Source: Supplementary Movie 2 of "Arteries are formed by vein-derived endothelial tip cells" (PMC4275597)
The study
The authors amputate the tail fin of adult zebrafish, film the vessels regrowing in living, anaesthetised fish, and follow how endothelial cells behave as a vessel plexus remodels into arteries and veins.

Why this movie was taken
It is the wild-type record of endothelial cell division in a regenerating fin ray. Tg(fli1a:nEGFP)y7 labels all endothelial nuclei (green); Tg(-0.8flt1:RFP)hu5333 labels arterial endothelial cells (red). Both panels show the same field, with dividing cells marked by open circles on the left and filled circles on the right. Mark colour gives the vessel of origin: yellow, lateral veins; red, arteries; turquoise/green, medial vein. Printed labels at the start read, left to right: vein, artery, vein, artery, vein. Confocal, one frame every 15 min for 24 h; clock in h:min:s. The movie opens with a title and legend. The stage is probably 9 days after amputation, as in the companion movie, but is not stated for this one. No scale bar is given.

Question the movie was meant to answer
Which endothelial cells divide during vessel regrowth, where are they, and how does division compare between cells of different vessel origin?

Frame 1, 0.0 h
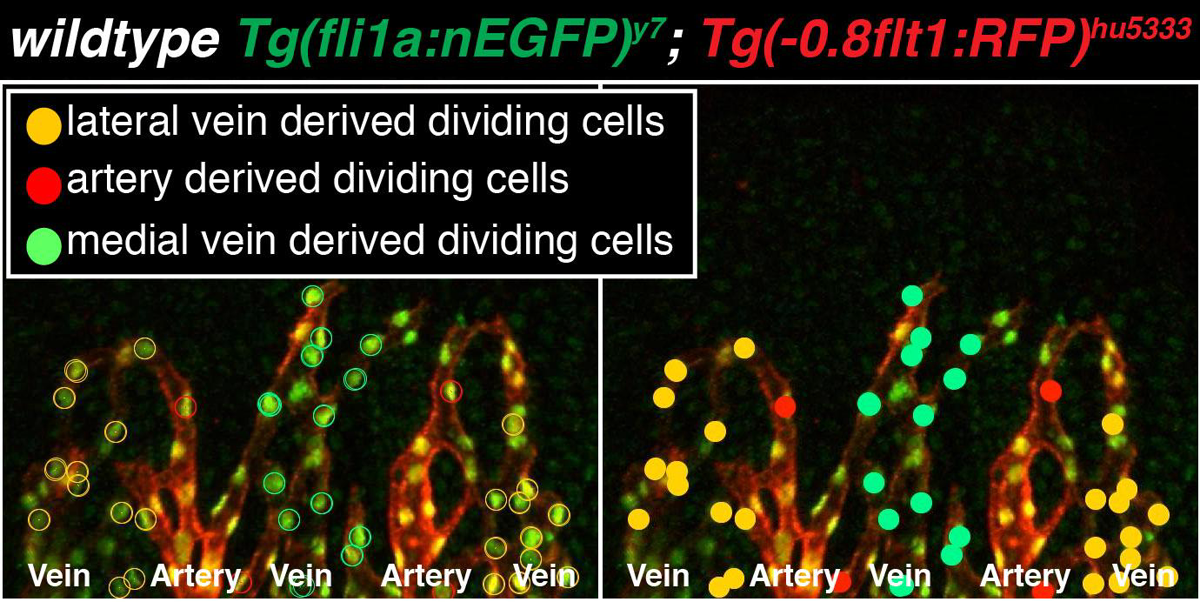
The regrowing fin ray rebuilds its circulation by extending endothelial tubes into avascular regenerate tissue. In an intact fin, arteries carry blood outward and veins return it; here two arteries alternate with a medial and two lateral veins, joined distally by an immature plexus. Growth needs both migration at the front and new cells, and the movie asks which vessels supply those cells. The fli1a reporter shows every endothelial nucleus, so divisions can be followed, while flt1 reports arterial identity.

At the start, the plexus is actively advancing. Arteries arch over to meet the lateral veins, whereas medial-vein branches end in tapered, apparently blind sprouts pointing into vessel-free tissue, probably drawn by growth factors such as VEGF. The flt1 signal is strongest in the arterial trunks but extends into the arches and a leading medial sprout, so arterial-type expression already reaches cells assigned a venous origin.

The authors' marks fall mostly on lateral- and medial-vein-derived cells, along the stalks and near the front; only a few are artery-derived. So many cells are unlikely to be in mitosis at once, so the marks probably flag cells that divide later. No division can be confirmed from this single frame.

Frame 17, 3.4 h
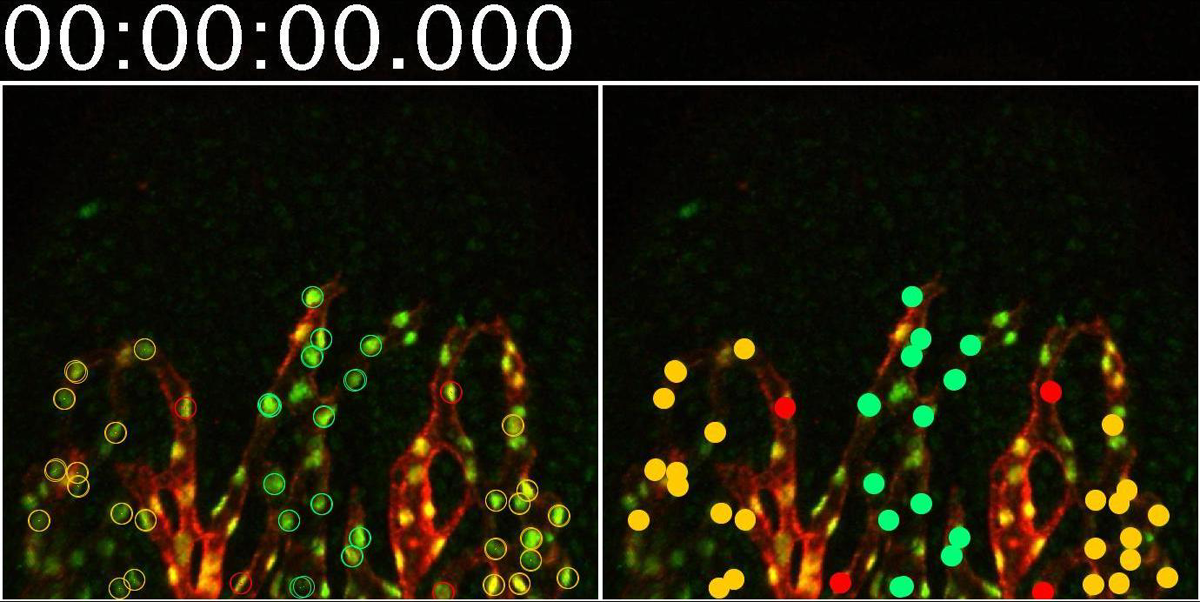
The vessels have not changed, because the movie's own clock still reads zero: only the legend has gone, and no growth or division can be inferred from this interval.

The starting plexus is now fully visible. Beyond its arches and medial sprouts, the distal regenerate has no continuous vessel, so endothelial cells still have to colonise that tissue. One isolated fli1a-positive nucleus lies well ahead of the front on the lateral side. With no visible link to a vessel, it may be a non-endothelial cell expressing the reporter or an autofluorescent cell.

With the vessel labels gone, about four artery-derived marks can be counted, against roughly a dozen medial-vein and over twenty lateral-vein marks. Some single nuclei carry two nearly concentric circles, as in the lateral-vein arch, probably one track for each future daughter. That supports reading the marks as cells that will divide later, with a strong venous bias, though counts per available cell are not given.

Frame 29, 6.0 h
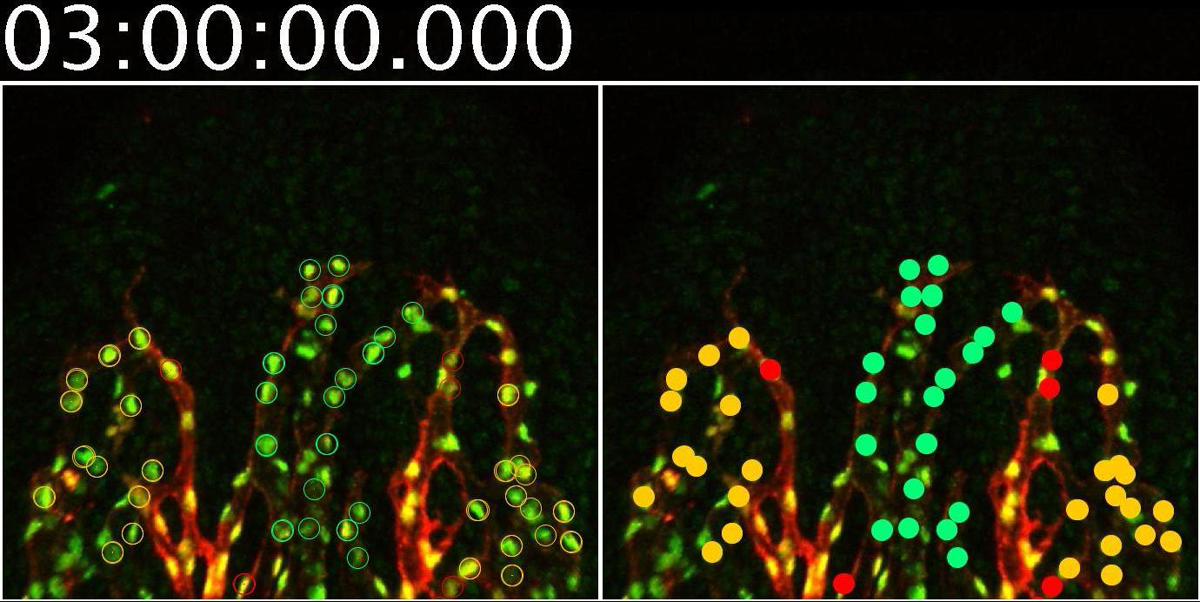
The plexus is now dividing, fusing and sprouting at once. Divisions confirm that marks are placed on cells before they divide: overlapping tracks part into two nuclei, often lined up along the vessel, so each division probably lengthens the tube. Medial-vein cells lead. A stalk cell's daughters separate over the first two hours, and near the leading sprout's tip three marked nuclei become five, so cells at or close to the front proliferate as well as migrate. Medial-vein marks rise from about 13 to 20. A lateral-vein arch cell also divides, and one artery-derived cell does so in the last half hour, so arterial cells are not barred from dividing.

Meanwhile, the other medial sprout reaches the neighbouring artery–vein arch, probably anastomosing, and a small opening appears at the junction; flow cannot be judged. The opposite arch sends out a thin flt1-positive process from its apex after about two hours, probably a new tip cell starting the next round of sprouting.

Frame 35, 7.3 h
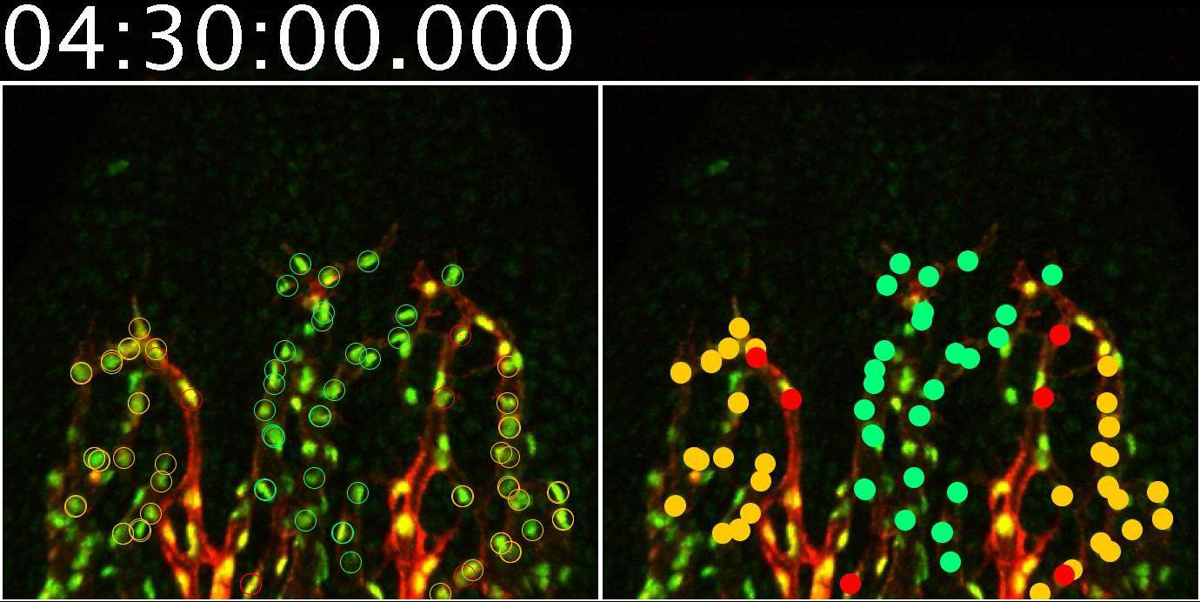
Vein-derived cells are now multiplying and moving into the arches. The foremost cell of the medial branch that reached the artery–vein arch travels steadily across the junction, and by 04:30 it lies at the arch apex beside strongly flt1-positive cells. This strengthens the case for anastomosis and shows that the joint carries cells from one vessel into the other; whether this cell will become arterial is not yet known.

Division continues behind it and near the leading sprout's tip, with new medial pairs at about 03:30 and 04:00. Along the arch's venous limb, a lateral-vein cell divides at 03:30 and marked nuclei spread into a file, probably lengthening the tube. In the opposite arch, an artery-derived cell divides at 04:00. At 04:30 the lateral-vein cell at the base of the apical sprout divides, leaving one daughter on the arterial side. The leading medial sprout extends its thin process as its front nucleus follows, so proliferation and migration proceed together.

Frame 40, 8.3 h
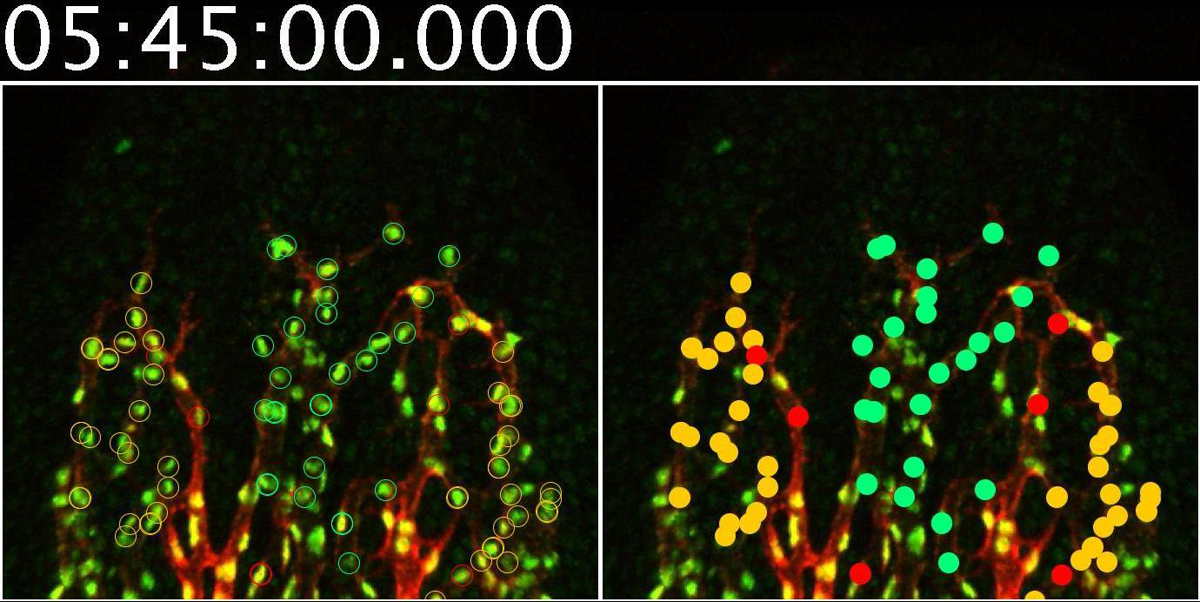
Proliferation now shifts to the lateral-vein arch that is sprouting, where new cells are fed into the sprout. An inner-limb cell divides at about 04:45; one daughter climbs to lie beside an artery-derived cell. An arch cell divides at about 05:00, and one product follows the leading nucleus, which has moved into the lengthening apical process. With pairs separating lower down, lateral-vein marks on this side rise from about 15 to 19. Artery-derived marks stay at six, showing no new division.

From about 05:00 a second flt1-positive process grows from this arch's arterial side. Its cell of origin is unclear, so arterial-type cells may sprout even while dividing rarely.

Medial-vein cells mainly migrate: a second one crosses the junction to the flt1-positive arch apex, while others line up along the connection, suggesting collective movement. The first crosser now lies just distal to the arch, probably beginning a new sprout. Two marked cells also advance into another branch of the leading medial sprout.

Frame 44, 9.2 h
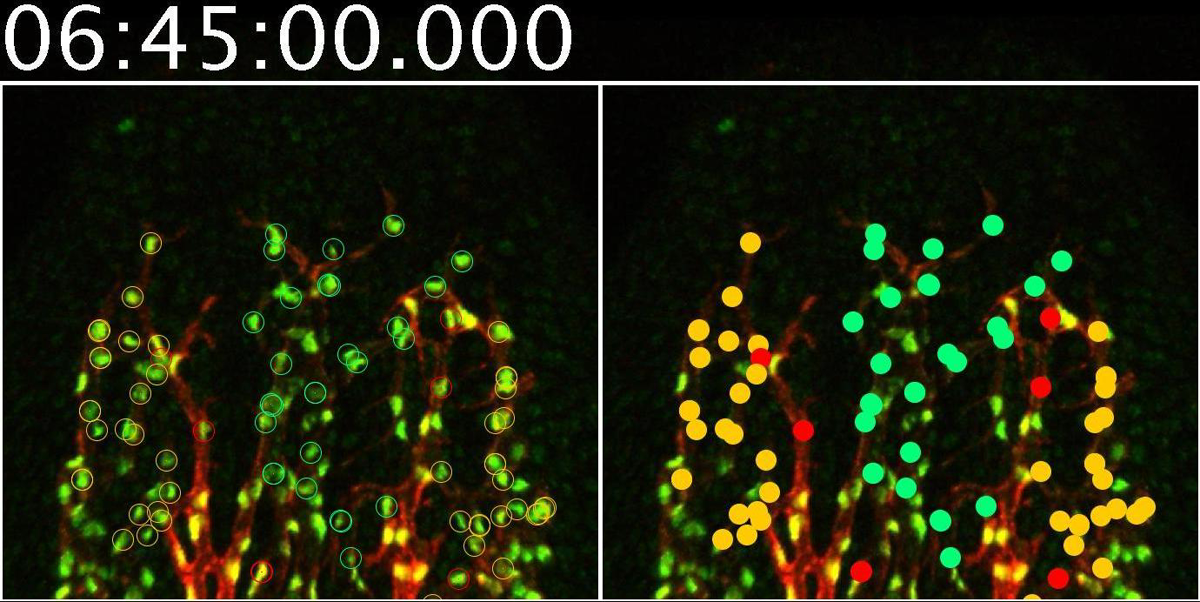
The plexus now turns to internal connection and rearrangement, with lateral-vein cells still the clearest source of new cells. At about 06:15 a lateral-vein cell on the short branch linking artery and vein divides: its fli1a signal dims at 06:00 and two nuclei follow. Over the next half hour one daughter moves toward the arterial trunk, ending beside an flt1-positive nucleus, and the other toward the vein, so one division supplies both ends of the link. Medial-vein marks stay near 24 and artery-derived marks at six, so neither group shows a clear division.

Medial-vein cells mostly migrate. The second cell to cross moves over the arch apex, behind the first, while the file following them bunches into two pairs, so cells travel at different speeds. Whether the connection between the pairs is thinning is unclear.

Thin flt1-positive processes reach inward across this arch and from the artery toward the medial vein, probably probing for new connections. In the opposite arch, the apical sprout's lead nucleus keeps advancing and the arterial-side process lengthens.

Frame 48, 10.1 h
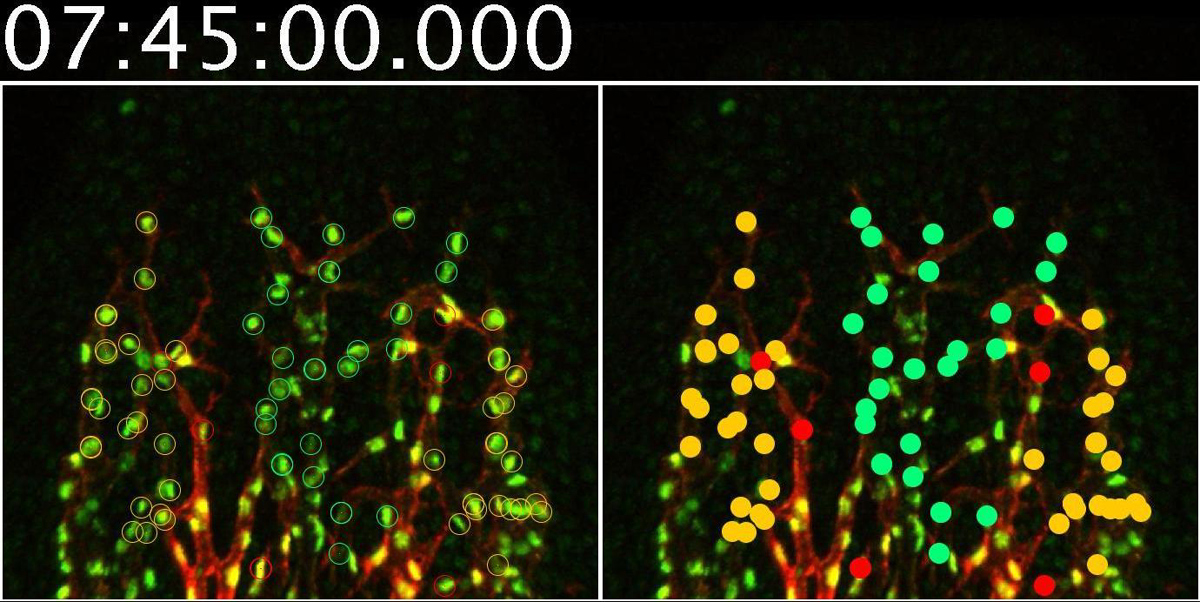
The plexus now grows mainly by moving cells into new branches. The one clear marked division is in a medial-vein stalk cell at about 07:15. In the crowded lateral branch, four marks that were already distinct at 05:30 had bunched together and now spread out again, so this separation is not evidence of division; artery-derived marks stay at six.

The second medial-vein cell to cross the junction now leaves the arch and follows the first into the distal sprout, strengthening the earlier guess that they are building a branch. The next pair separates, one cell climbing toward the apex while an unmarked flt1-positive nucleus moves the opposite way, so cells exchange positions within a single vessel.

An unmarked nucleus from the arch's inner branch enters the thin process aimed at the medial vein, making it a genuine sprout that grows back toward older vessels and advances without a marked division.

In the opposite arch, a lateral-vein cell passes the artery-derived cell to the arterial side, where the flt1-positive process now forks. Whether venous cells gain arterial identity remains unresolved.

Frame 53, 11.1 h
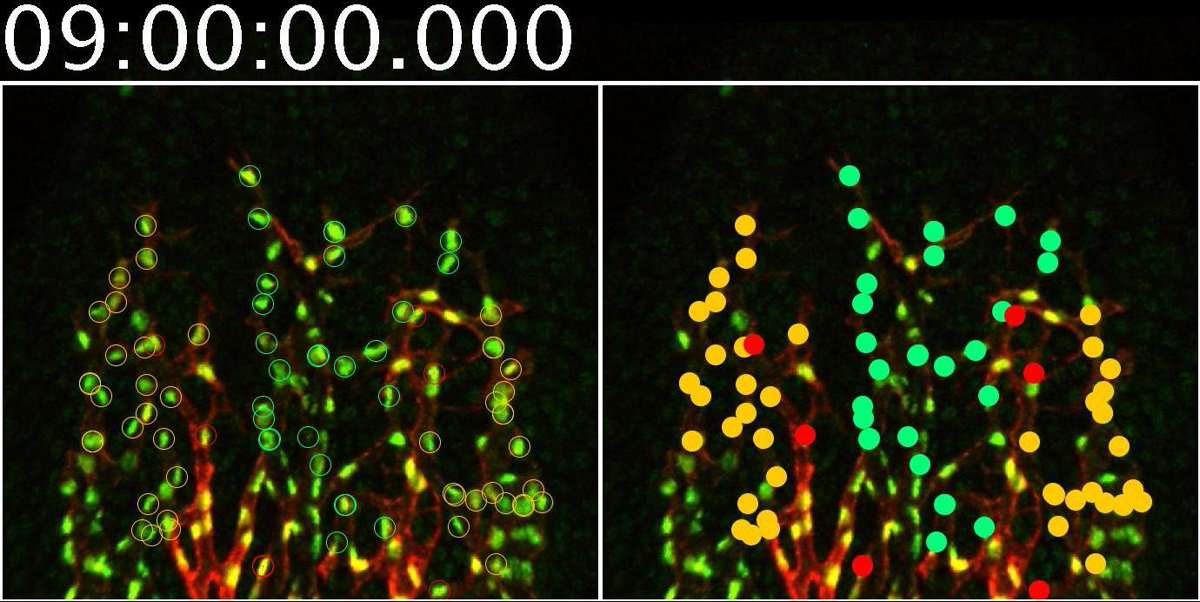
Lateral-vein cells are now the clear source of new cells. In the arch beneath the apical sprout, one divides at about 08:15 and another at about 09:00, the second leaving daughters aligned toward the sprout. Just before that second division, at 08:45, the nuclear reporter dims and spreads into the cell's process, as expected when the nuclear envelope breaks down. On the short artery–vein link, an overlapping pair separates and one cell moves toward the artery. Artery-derived marks stay at six and medial-vein marks show no clear net gain.

A lateral-vein cell enters the base of the flt1-positive arterial-side sprout, so venous cells help build it, whoever began it.

Medial-vein cells move independently: the leading sprout's front nucleus surges into its process, mainly around 08:30, outpacing its follower. Another turns from the junction down the inner branch of the joined artery–vein arch, while an artery-derived cell shifts across that arch's apex beside a medial-vein cell, so vessel origins mix in both directions. The inward sprout's lead nucleus nears the medial vein; fusion is not yet clear.

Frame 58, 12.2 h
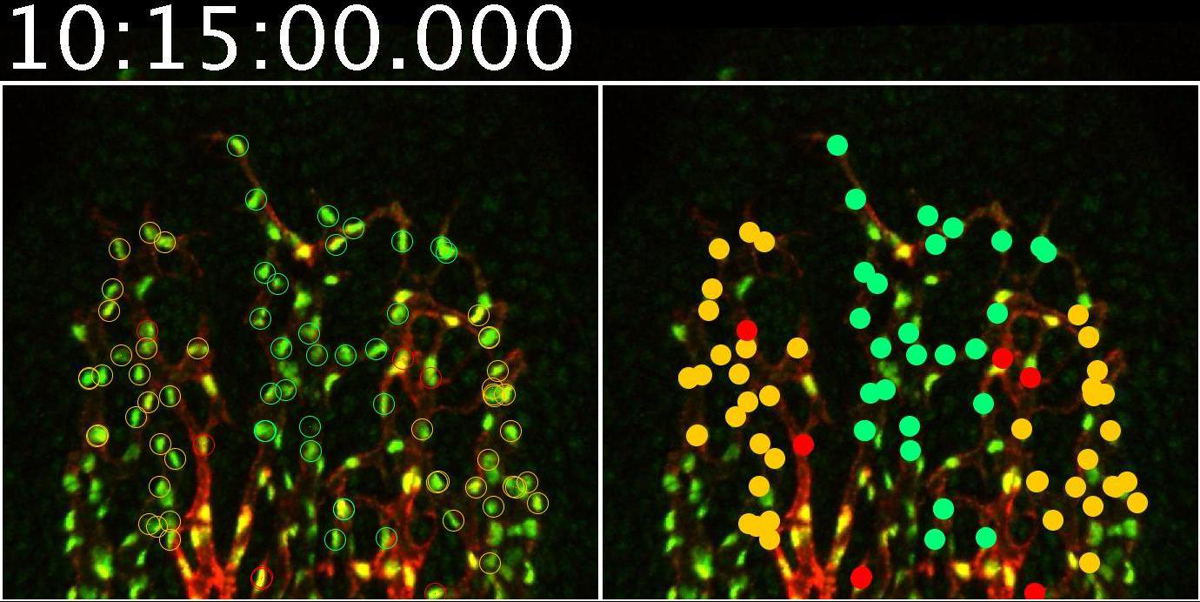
The distal sprouts now bend back toward the artery–vein arch, while division is sparse. One medial-vein cell divides at about 10:00 where the connecting branch begins, its nuclear signal dimming at 09:45 and two nuclei following. In the leading medial sprout's side branch, two bunched medial-vein cells separate from about 09:15 and one moves out along the flt1-positive strand; both had been distinct before they bunched, so this is migration rather than division. Artery-derived marks stay at six and lateral-vein marks show no clear net gain.

The side branch's own front cell turns at the end of that strand, and by 10:15 it lies in a limb descending toward the artery–vein arch, probably a new anastomosis. The two medial-vein cells that crossed the junction earlier stay in their separate distal sprout, and they bunch until their nuclei overlap.

The artery-derived cell at the arch apex instead travels back down the inner branch, mostly by 09:45, so arterial cells rearrange without dividing.

The leading medial nucleus keeps advancing. The opposite arch's apical sprout stalls: its leader slips back, a follower draws level and a third cell climbs beside them, perhaps because tip position is being contested or the sprout is branching.

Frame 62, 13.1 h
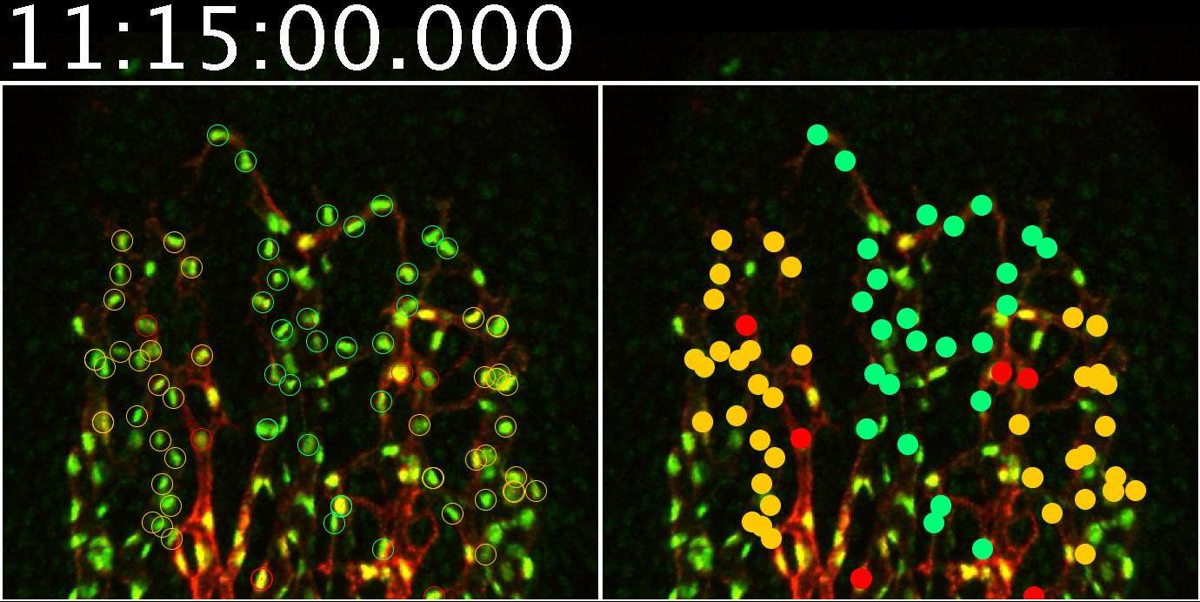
Medial-vein cells now build the new distal bridge by migration, while the opposite apical sprout resumes growth. Beyond the artery–vein arch, the two medial-vein cells that crossed the junction had bunched until their nuclei overlapped; by 11:15 they part again. They were distinct before bunching, so this is no division. Artery-derived marks stay at six, and medial-vein and lateral-vein marks show no clear gain.

Medial cells advance along the curved flt1-positive strand, and the nucleus in its far limb descends toward the arch, strengthening the case for a continuous loop; lumen and flow remain unproven. A second route forms beside it: an unmarked nucleus leaves the arch's lateral shoulder and climbs the strand leading to the crossing cells' sprout, so that sprout is also linked to the arch.

In the opposite arch, the two foremost lateral-vein cells move medially and separate, one turning downward toward the arterial-side sprout, probably seeking fusion. Another climbs behind, so the earlier stall was temporary.

At the leading medial tip, the follower closes on a slower front nucleus as a thin process bends toward this arch; by 11:00 it reaches far, then shortens, suggesting exploration without a stable contact.

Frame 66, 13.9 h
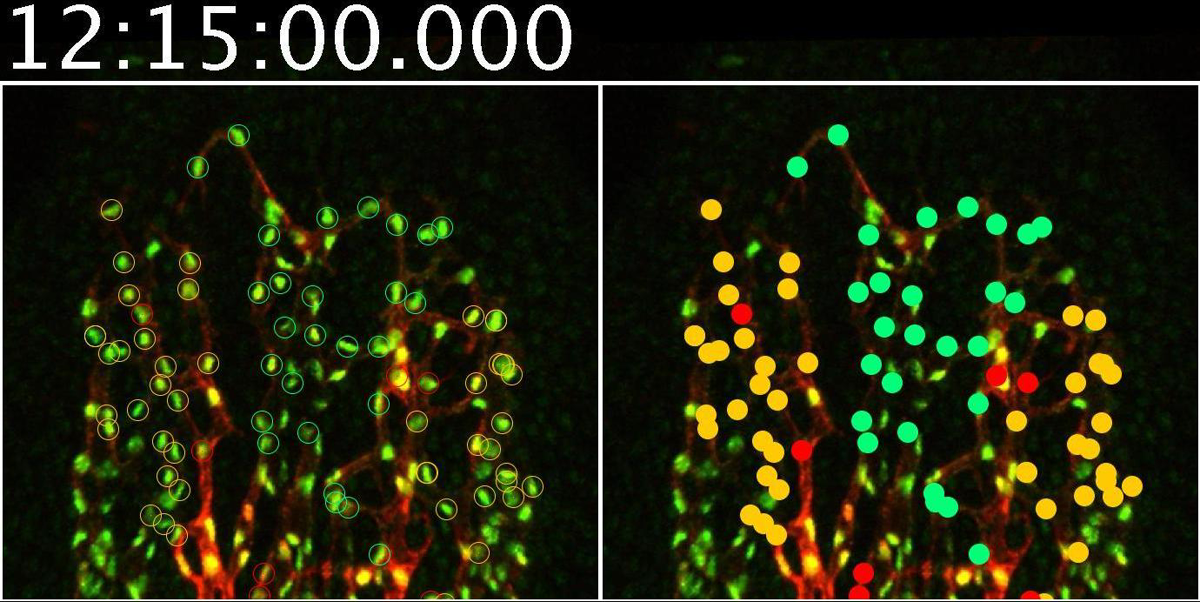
Cells of all three origins now divide, and the distal sprouts turn back toward one another. At about 12:00 an artery-derived cell in the proximal plexus divides, taking these marks from six to seven: arterial cells remain able to divide, but this is the first clear case since 04:00. Medial-vein stalk cells divide at about 12:00 and 12:15, and a lateral-vein cell does so at 11:45, well behind the front, so growth is also fed from older vessel.

At the leading medial tip, the front nucleus rounds the bend and descends the thin process toward the opposite arch, while its follower takes the bend. That process is therefore a growing sprout rather than mere exploration, though contact is not visible. In the opposite arch, the foremost lateral-vein cell pushes distally, while two others move down onto an flt1-positive strand that now looks continuous with the arterial-side sprout, probably closing a loop. Medial cells keep streaming along the other distal bridge, one passing its apex into the far limb.

